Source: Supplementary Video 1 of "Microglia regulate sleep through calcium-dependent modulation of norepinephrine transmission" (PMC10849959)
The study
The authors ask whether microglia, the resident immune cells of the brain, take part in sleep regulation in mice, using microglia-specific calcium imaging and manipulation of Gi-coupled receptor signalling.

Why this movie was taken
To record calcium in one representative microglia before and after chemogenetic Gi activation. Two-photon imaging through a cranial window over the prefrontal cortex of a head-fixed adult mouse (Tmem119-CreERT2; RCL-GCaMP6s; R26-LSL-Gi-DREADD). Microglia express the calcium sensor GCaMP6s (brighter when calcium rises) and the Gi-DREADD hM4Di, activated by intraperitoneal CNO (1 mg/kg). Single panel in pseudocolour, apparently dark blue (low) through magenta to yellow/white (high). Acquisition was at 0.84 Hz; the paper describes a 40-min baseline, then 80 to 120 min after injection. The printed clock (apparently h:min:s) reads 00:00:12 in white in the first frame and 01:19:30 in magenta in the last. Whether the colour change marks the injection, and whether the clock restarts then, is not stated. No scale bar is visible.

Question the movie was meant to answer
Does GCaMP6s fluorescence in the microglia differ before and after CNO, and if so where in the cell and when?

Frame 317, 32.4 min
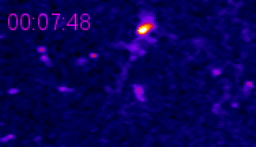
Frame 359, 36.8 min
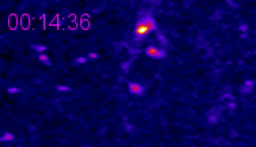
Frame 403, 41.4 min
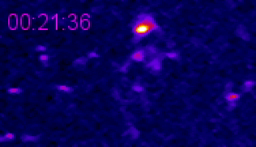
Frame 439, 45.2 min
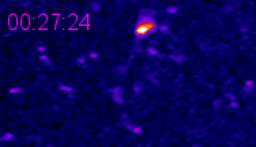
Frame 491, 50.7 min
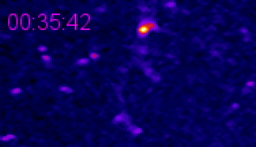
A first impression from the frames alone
Post-CNO process activity comes in three bouts separated by quiet spells. Seen: process signal is high at about 5-23, 30-34 and 54-63 min, with quiet spells near 24-29 and 46-51 min; different sites dominate each bout. The baseline also went from a busy first 16 min to near silence. Inference: CNO may amplify a slow cycle the cell already has, or receptor desensitisation and store refilling may pace it. Because the study concerns sleep, the bouts could also follow changes in arousal, noradrenaline or sleep in the head-fixed mouse, and so be a secondary effect of CNO. The last bout comes when free CNO would be expected to be falling.

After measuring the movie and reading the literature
Three calcium bouts match chance overlap of local events
In one mouse microglial cell filmed after the drug, the branches brighten around 10–20, 30–34 and 54–62 minutes, but the lulls are shallow, mostly different branches are responsible each time, and independently timed local events would give such humps about as often, so this single movie gives no good evidence for a strong cell-wide slow cycle.

The decisive tests, vehicle recordings, other cells and EEG, cannot be run: there is one cell in one movie. What follows holds for that cell only.

After CNO its branches light up unevenly. The fraction of the arbor brighter than a cell-free area allows is 5.9% in the first five minutes, 10.3% at 5-23 min, 9.3% at 24-29, 11.4% at 30-34, 7.6% at 46-51 and 12.9% at 54-63; the control area stays near zero. So the reader saw something real. But the lulls are shallow and the count of three is fragile: the middle peak depends partly on a patch at the image border, a small fourth peak lies at 43-46 min, and activity climbs again at 75-80 min. The baseline falls only in its last eight minutes.

Does the cell cycle as a whole, or do branches act on their own schedules and sometimes coincide? Of 28 blocks of arbor, 9, 10 and 14 rise in the three bouts, 15 in only one, and 2 in all three. Shifting blocks independently in time gives almost the same fluctuation (p = 0.31 and 0.38), and such shuffled cells show three or more humps in 61-67% of runs. The test finds a shared drive of half the local signal size in 40 of 40 runs, but one of 0.2 in only 15-28%. A strong common cycle is therefore unlikely; a weak one stays open.

Some results went the other way. Small tiles exceed chance, before and after CNO; I infer one process crossing several tiles. At baseline, the right field, and both fields together, exceed chance even in large blocks, while reference spots dim. Focus and brightness proxies explain 47% of post-CNO variance, and the dip near 42 min coincides with dimmed spots and a distorted frame.

Arousal could contribute, but mean NREM episodes last minutes, average noradrenaline falls progressively after CNO, and the neighbouring field tracks the arbor at r = 0.11. Desensitisation and store refilling are untested.

The source paper draws the ordinary version: Fig 2b shows single process sites with separate humps, Fig 2c a population rise to a plateau. ED Fig 5e shows some clustering in a Gq cell. Local process events are known.

I conclude that the uneven activity is partly confirmed, and that a CNO-amplified or paced slow cycle is not supported. Overlapping local events plus focus changes are the best account (about 0.7, inferred).

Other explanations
1. Arousal/sleep, noradrenaline or adenosine pacing (about 0.12; deciding test, EEG or sensor with this cell, cannot be run). For: microglial Ca2+ is higher in NREM and changes over about a minute at transitions (Fig 4a-c). Against: mean NREM episodes last about 2-3 min (ED Figs 3b, 5a), shorter than 4-18 min bouts; noradrenaline after CNO falls progressively in the session average and the example traces show no obvious three-bout pattern (Fig 5b,c; other sessions); the neighbouring right-hand field tracks the arbor at only r = 0.11. Slow changes in sleep density remain possible.
2. Focus, position and brightness changes alone (about 0.10). For: R2 0.47. At about 42 min reference puncta dim with a y shift near 0.75 px, and frame 539 is visibly distorted. Correction moves 40-46 min from 7.7 to 10.5%, so that lull is largely focus/motion. Soma shape differs after injection, and the arbor map correlates only 0.65 across the injection against 0.75-0.87 between adjacent baseline windows. Against: corrected signal still peaks near 18 and 61 min at most settings, and local bright blobs appear while puncta stay steady.
3. Intrinsic cell-wide slow cycle, receptor desensitisation or store refilling (about 0.06; no experiment here tests the mechanism). Against: no shared timing beyond chance at block scale; a single autocorrelation peak at about 21 min (0.32), less than four cycles; baseline shows one hump at about -25 min, not repeated bouts. For: that 21-min peak and the fine-tile p values.

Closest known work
PMC10849959 (source; passages and figures opened), nearest: same preparation; Fig 2b shows irregular, site-specific process transients after CNO. Whole-arbor timing was not analysed. What is left as new is only that, in one cell, the summed signal has humps compatible with chance.
PMC12772526 (passages opened): Glia 2026, awake-mouse microglia, event-based analysis; mostly local process events, partly P2Y12-driven. Differs in 10-min recordings and no Gi-DREADD.
PMC7402678 (passages opened): eLife 2020, distinct microdomain signalling in awake mice, process Ca2+ rising with hypoactive neurons. Differs in no microglial Gi drive; no bouts in the passages read. It also reports temporally coordinated low-level events with Lck-GCaMP6f, so coordination exists in another sensor line.
PMC13564824 (passages opened): microglial Ca2+ follows brain state and adenosine in freely moving mice; supports the arousal rival, though Ca2+ is higher in wake, opposite to the source paper.
PMC6418145 (passages opened): after 3.5 mg/kg i.p., free CNO in CSF falls to about half the hM4Di EC50 by 60 min. This supports the reader's remark on CNO decline; dose differs, and the paper's population Ca2+ is still high at about 70 min (Fig 2c).

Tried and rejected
Three thresholds, with and without the top border strip: the 18 and ~60 min peaks persist (sometimes shifted after focus regression); the 33 min one does not. Regression on puncta brightness, soma peak, background and x/y drift. Circular-shift surrogates at three block sizes, with injected common drive as positive control and a weaker-drive power curve. The first 11-px result (p about 0.02) looked like coordination but was lost with larger blocks, except for the baseline right field and both fields together. Splicing and duplicate frames checked and rejected. Bleaching as the cause of the post-CNO bouts rejected: puncta are nearly flat after injection apart from dips. Soma excluded because its display is saturated. No paper on Gi-driven microglial calcium bouts appeared in six searches.

